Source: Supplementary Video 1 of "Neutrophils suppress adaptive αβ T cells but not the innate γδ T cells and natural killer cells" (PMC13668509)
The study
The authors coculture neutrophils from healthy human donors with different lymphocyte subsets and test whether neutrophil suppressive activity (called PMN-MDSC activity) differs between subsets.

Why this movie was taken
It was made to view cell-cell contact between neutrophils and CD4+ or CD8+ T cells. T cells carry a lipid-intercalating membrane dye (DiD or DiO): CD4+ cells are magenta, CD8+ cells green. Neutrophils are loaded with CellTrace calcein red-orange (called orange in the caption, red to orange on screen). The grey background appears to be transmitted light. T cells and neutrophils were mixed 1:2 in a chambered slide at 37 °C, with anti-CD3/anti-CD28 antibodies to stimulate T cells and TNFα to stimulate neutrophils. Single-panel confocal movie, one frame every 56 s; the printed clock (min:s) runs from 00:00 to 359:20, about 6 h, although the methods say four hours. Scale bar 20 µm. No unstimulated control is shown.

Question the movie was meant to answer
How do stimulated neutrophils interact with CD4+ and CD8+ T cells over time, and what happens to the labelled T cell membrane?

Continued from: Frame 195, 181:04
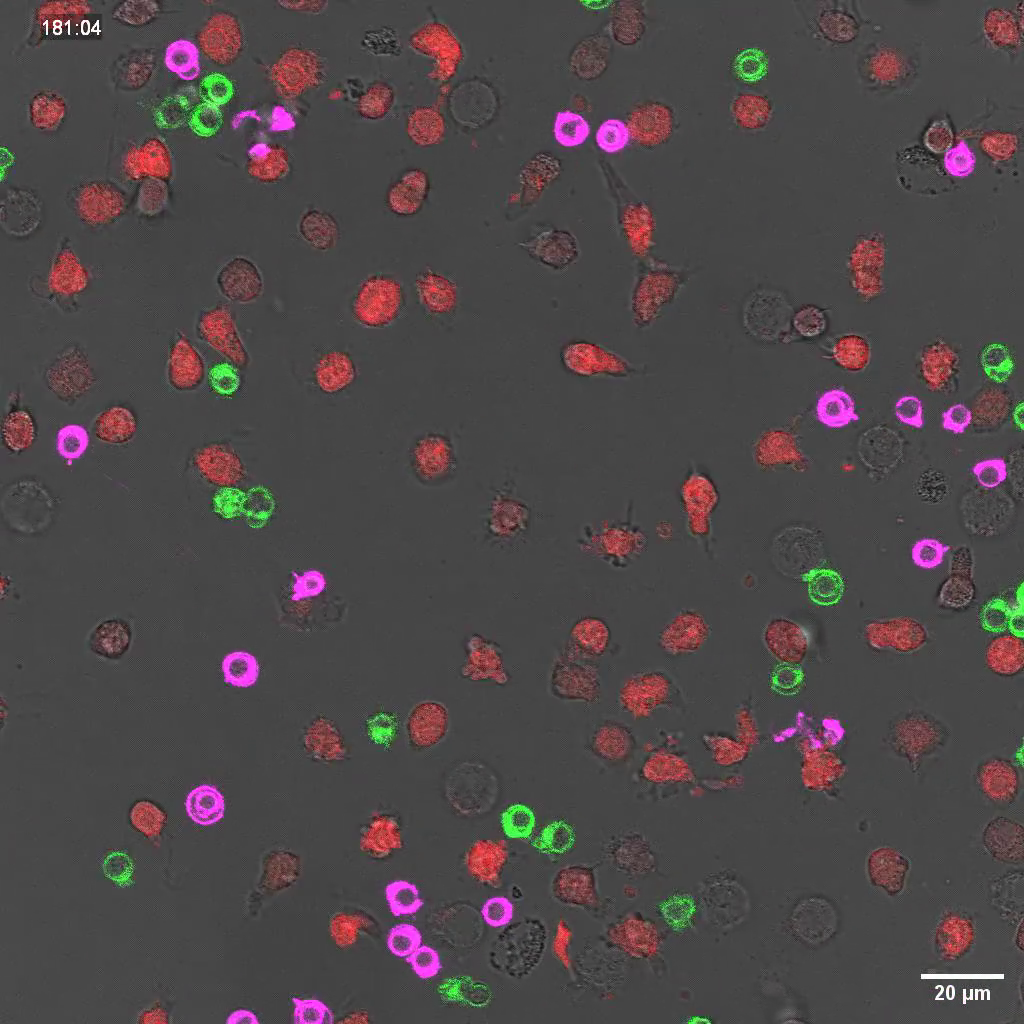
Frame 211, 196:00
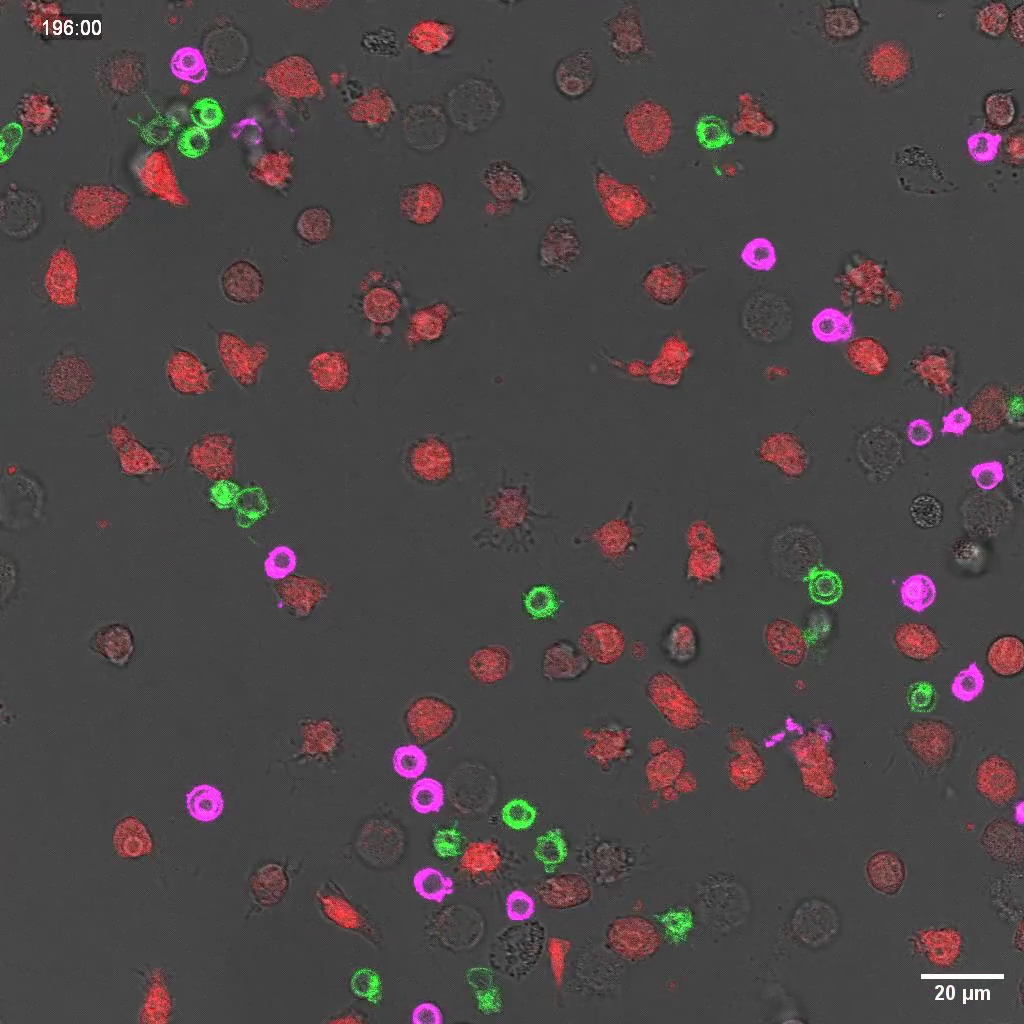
The upper CD4+ cluster has lost most of its visible membrane dye. Between 181 and 187 min two of its CD4+ profiles faded and the DiD area fell by about four fifths, leaving an arc and specks beside blurred, raised bodies. Lifting out of the focal plane probably explains much of this, as before. A calcein-positive neutrophil had rested against the cluster for over an hour, however, and a DiD speck lay at its edge at 183 min and within its outline at 195 min, so transfer is plausible.

Neutrophil death continues. Two rounded neutrophils near the upper clusters became pale, calcein-free bodies where they lay, again consistent with membrane rupture. Others, including one elongated at 181 min and blebbed by about 193 min, keep their calcein. That resembles apoptosis, but blebbing can be reversible and no death marker tests it.

T cells detach intact elsewhere. The CD4+ pair beside the tailed neutrophil separated by 184 min; its members travelled about 55 and 70 µm, and a CD8+ cell about 90 µm, in the shared drift direction. The pivoting CD4+ cell shrank to a small DiD patch over its neutrophil around 188–191 min, then showed a full ring again, so tilting fits better than loss. A DiD fleck sits at that neutrophil's edge. The branched remnant persists.

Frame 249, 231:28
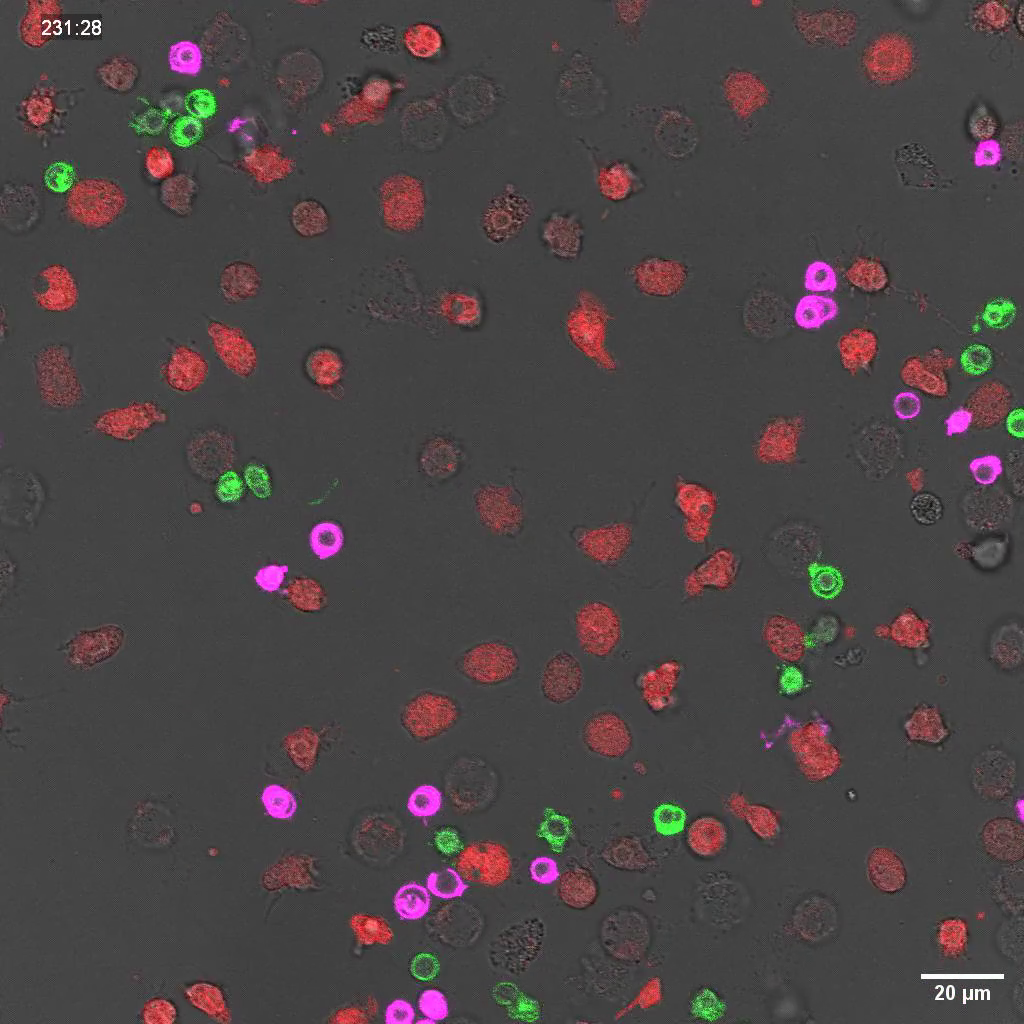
Surviving neutrophils are recovering while others rupture. Two calcein-bright neutrophils that bristled with retraction fibres at 196 min have smoothed into oval and tapered cells, and fewer now look blebbed. This weakens my apoptosis suggestion for at least some of the irregular, calcein-positive cells; reversible contraction fits better. Elsewhere, including beside the CD8+ pair, neutrophils have become pale and nearly calcein-free, so death continues.

A calcein-positive neutrophil beside the upper cluster now carries a small DiD speck within its outline in several frames (204, 209 and 217 min). The cluster's own DiD has not returned, so this is a better candidate for transfer than earlier ones, although one plane cannot separate inside from on top.

T cells keep cycling between release and capture. One CD4+ cell left the lower group and travelled roughly 125 µm by 219 min, while another joined that group and stayed. A CD8+ cell moved about 65 µm, then paused for nearly 20 min.

Fine DiO threads have lain around the CD8+ pair since about 199 min, shed by the pair or by a CD8+ cell that passed, so CD8+ cells also lose membrane without a visible bite. The pivoting CD4+ cell remains attached. The branched remnant persists, though fainter, under a neutrophil.

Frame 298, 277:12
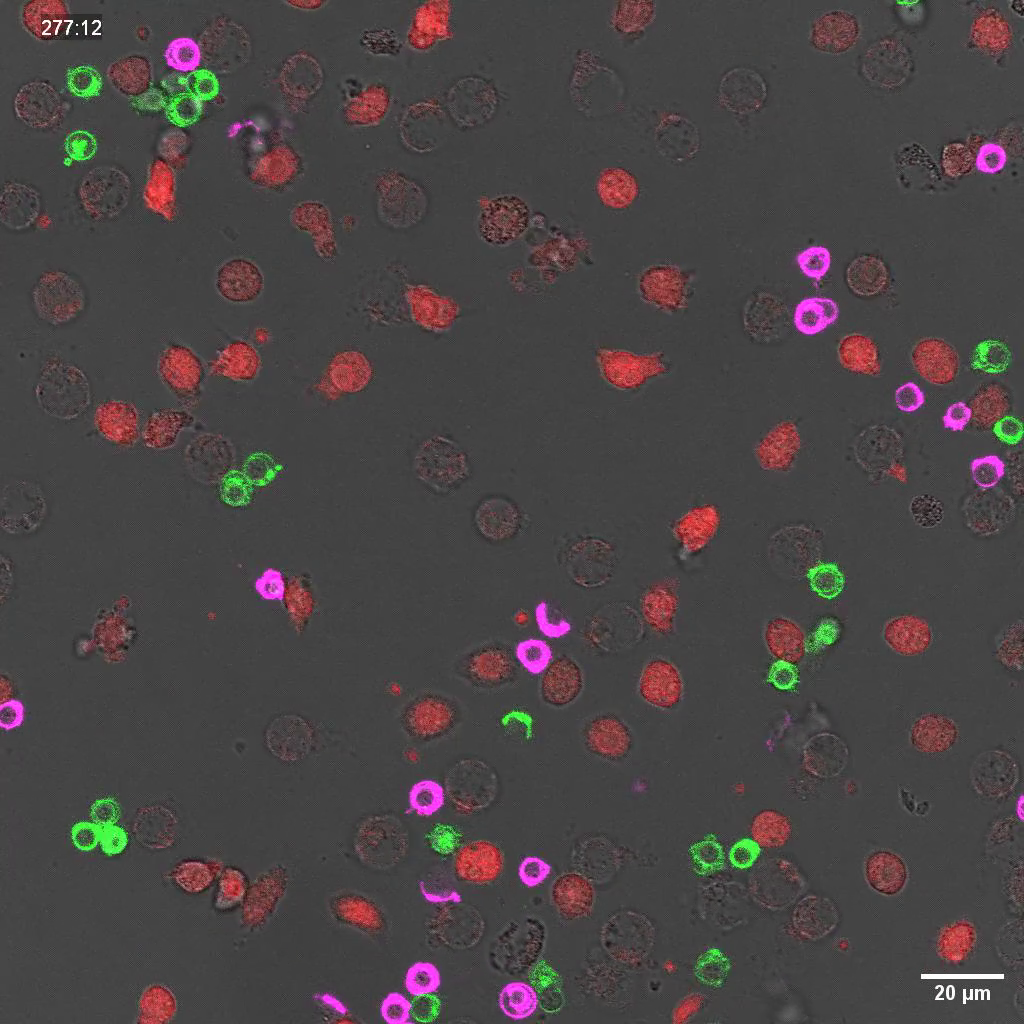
Some T cells now lose dye from part of their outline, so my view that contact leaves the outline intact no longer holds generally. One CD4+ cell had a full DiD ring while the neutrophil beside it ruptured, losing its calcein by about 257 min; within 3-4 min a gap opened, roughly facing that dead neutrophil, and the ring became a persistent crescent. A CD8+ cell turned into a crescent at about 260 min while touching the pivoting CD4+ cell. In the lower group, another CD4+ ring thinned to a basal arc as its body swelled and paled, suggesting lysis. Receptor-driven capping, T cell injury and local stripping could all give such shapes.

DiD now also lies within two calcein-positive neutrophils. The one beside the upper cluster carries its speck in many frames until about 264 min, shifting with the cell, the best transfer candidate in the movie. The other shows one repeatedly from 221 min, but it stays nearly fixed while the cell moves, so debris beneath it is possible. Brief specks also lie on the pivoting cell's neutrophil at 237–240 min.

Neutrophil rupture is accelerating, including the neutrophil over the fading branched remnant. Other T cells keep complete outlines.

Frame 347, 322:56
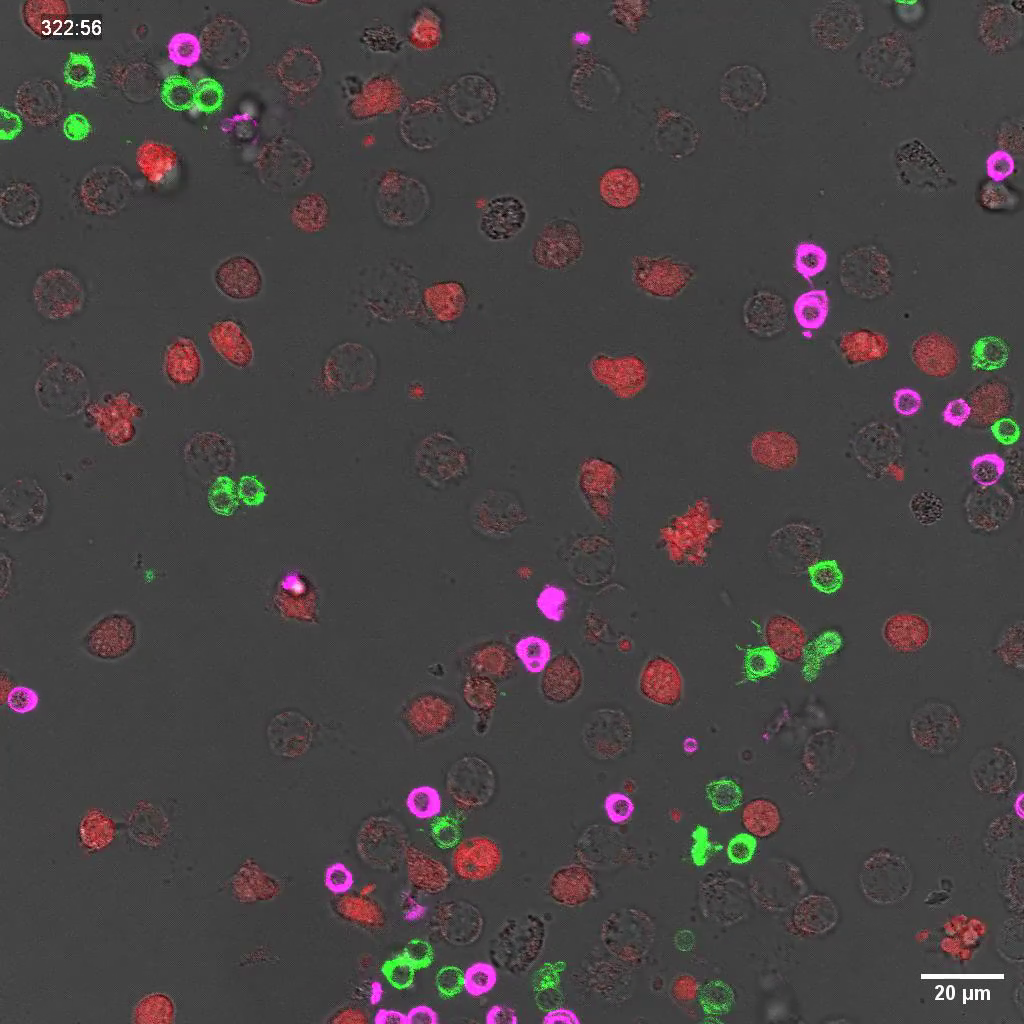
Two T cells that had lost part of their dye outline now look injured rather than locally stripped. The CD4+ crescent became a compact, almost uniformly DiD-filled body by 292 min and has stayed so; the travelling CD8+ crescent likewise filled in, became irregular and stopped beside other CD8+ cells. Dye reaching internal membranes of a collapsing cell fits better than stripping, though no death marker tests it.

The long-attached, pivoting CD4+ cell keeps shifting around its neutrophil and is now a compact DiD body overlying it. It has looked like this several times and returned to a full ring, most recently at 318 min, so riding on top or tilting fits better than uptake. The thinned CD4+ arc, now on a swollen, pale body, was stable until 321 min, then became a blurred patch as a neutrophil arrived.

Neutrophil rupture continues, one losing calcein between 292 and 300 min. The neutrophil that carried DiD specks beside the upper cluster is now pale too, so any membrane it held may have been released. Others stay blebbed for over 20 min with calcein retained, suggesting apoptosis, yet one smoothed again by 322 min. Many other T cells keep complete rings.

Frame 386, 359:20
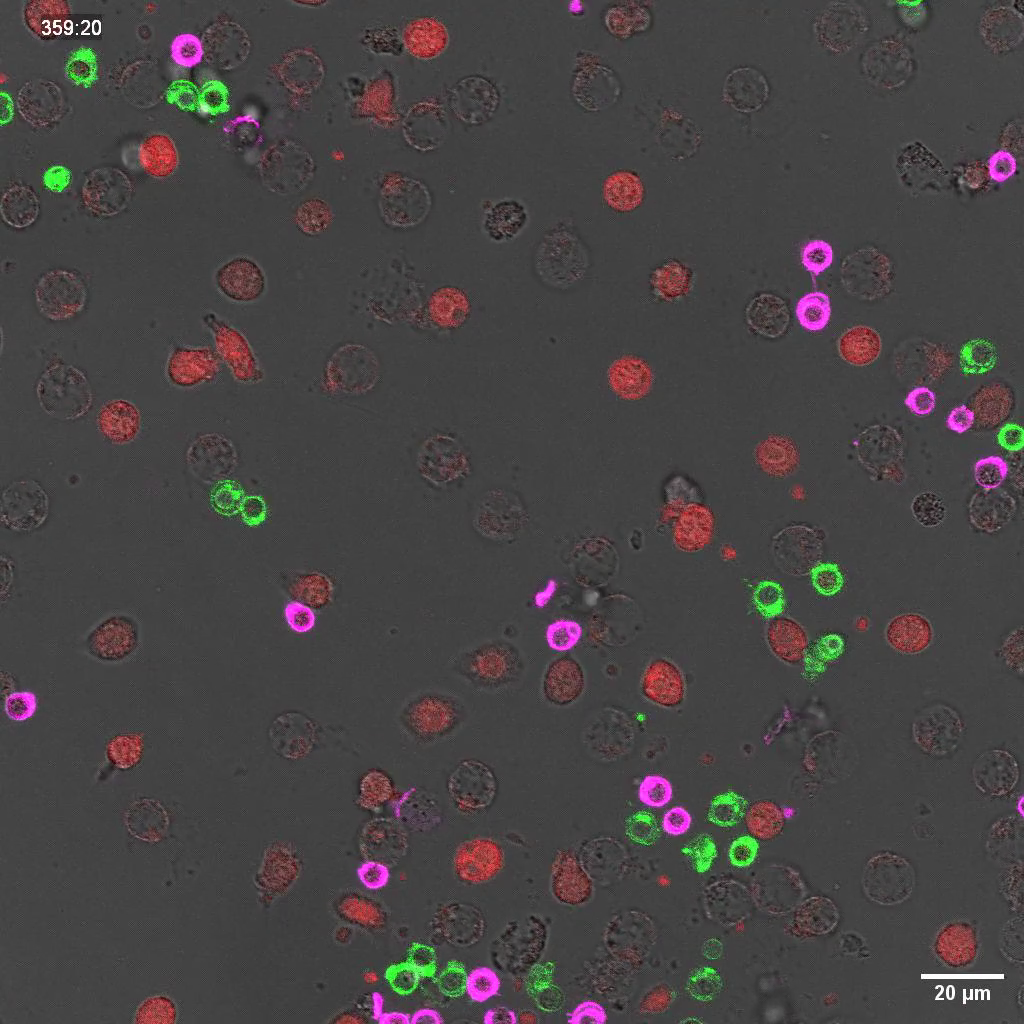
The pivoting CD4+ cell was not engulfed: after about four hours with its neutrophil, repeatedly lying over it and shifting back, it now sits beside it with a full DiD ring. Durable adhesion, with tilting or lifting from focus, explains its changes.

The collapsed, DiD-filled CD4+ cell behaves differently. A neutrophil reached it around 333–336 min, then itself rose out of focus alongside; by 341 min only a DiD strip remained, and the strip persists. Removal of injured-cell material is plausible, but lifting could also hide the missing dye. The thinned CD4+ arc, turned about by the arriving neutrophil, still lies on a pale, swollen body with faint DiD specks. Because that body developed from a CD4+ ring that stayed in place, it is more likely a lysed T cell than a dead neutrophil coated with T cell membrane.

Several blebbed neutrophils have rounded smoothly with calcein retained, further weakening my apoptosis suggestion, while others turned pale; calcein-positive neutrophils are now about half as many as before rupture spread. A CD4+ and a CD8+ cell travelled nearly 60 µm together into another T cell group. The branched DiD remnant survives. I see no clear DiD or DiO inside a neutrophil in this last frame, although small DiD specks were carried earlier.

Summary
TNFα-primed neutrophils met activated T cells in three overlapping phases. They first crawled as polarised cells and did most of the searching (00:00–07:28). By 22–47 min, many had flattened into thin adherent sheets, and by about 84 min most had drawn in again. From about 125 min, neutrophils rounded and abruptly lost calcein, which fits membrane rupture; the number of calcein-positive neutrophils stayed near 80 until about 165 min and roughly halved by 359:20.

T cells alternated between anchoring and release. Their membranes drew out into strands, which retracted, left fragments or slipped out of focus. Freed T cells of both subsets travelled tens of micrometres in a shared direction, so drift carried most of them, with some crawling. One CD4+ cell first moved nearly 30 µm against that drift toward an attached neutrophil, good evidence for local pulling. Another CD4+ cell stayed with its neutrophil for about four hours and kept its DiD ring. After about 254 min, a few T cells of both subsets lost part of their outline, collapsed into dye-filled bodies or swelled and paled. Several apparent losses or uptake events reversed, which pointed to focus, tilting or overlap.

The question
The movie answers this partly. Contact is clear: neutrophils touch both subsets, briefly or for long periods, and many T cells keep complete outlines (46:40, 181:04, 359:20). CD4+ membrane is more often seen as strands, fragments and frayed remnants, but CD8+ cells also shed DiO. Some shedding occurs away from neutrophils.

Transfer is plausible but small. A calcein-positive neutrophil that had rested against the upper CD4+ cluster for over an hour carried a DiD speck from about 183 to 264 min, after most of that cluster's DiD disappeared (181–187 min). Specks also appeared on a few other neutrophils, including the long-attached one. I saw no complete sequence of bite, severing and internalisation, and debris above or below a cell would look similar. In other work about 16% of human neutrophils took up CD4+ membrane dye in coculture (PMC4892539). Different dyes, a single focal plane and no unstimulated control prevent a firm comparison of subsets or attribution to neutrophil activity.

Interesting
First, neutrophils rupture asynchronously while many nearby T cells keep intact outlines, although one CD4+ ring opened 3–4 min after the neutrophil beside it ruptured. This could be lytic death driven by TNFα and adhesion, as in neutrophil necroptosis (PMC5833577), possibly with NET release, and could end suppression or injure a few neighbours. I am fairly sure of the calcein loss, unsure of the pathway. Impermeant DNA dye, elastase staining, MLKL, PAD4 or gasdermin D inhibition and a no-TNFα control would test it.

Second, T cells leave adhesive membrane strands without a visible neutrophil bite. These could be retraction fibres that supply debris for later uptake. I am fairly confident, but dye aggregates are possible. Neutrophil-free cultures, swapped dyes and integrin blockade would help.

Third, small DiD specks travel within a calcein-positive neutrophil's outline for over an hour (183–264 min). This could be trogocytosed membrane, or shed debris and dye, since such lipid dyes can also pass to unlabelled cells and label dead ones (PMC10353338). My confidence in uptake is low to moderate. Z-stacks with CD66b and a T cell surface protein marker, plus killed-neutrophil and transwell controls, would distinguish these.

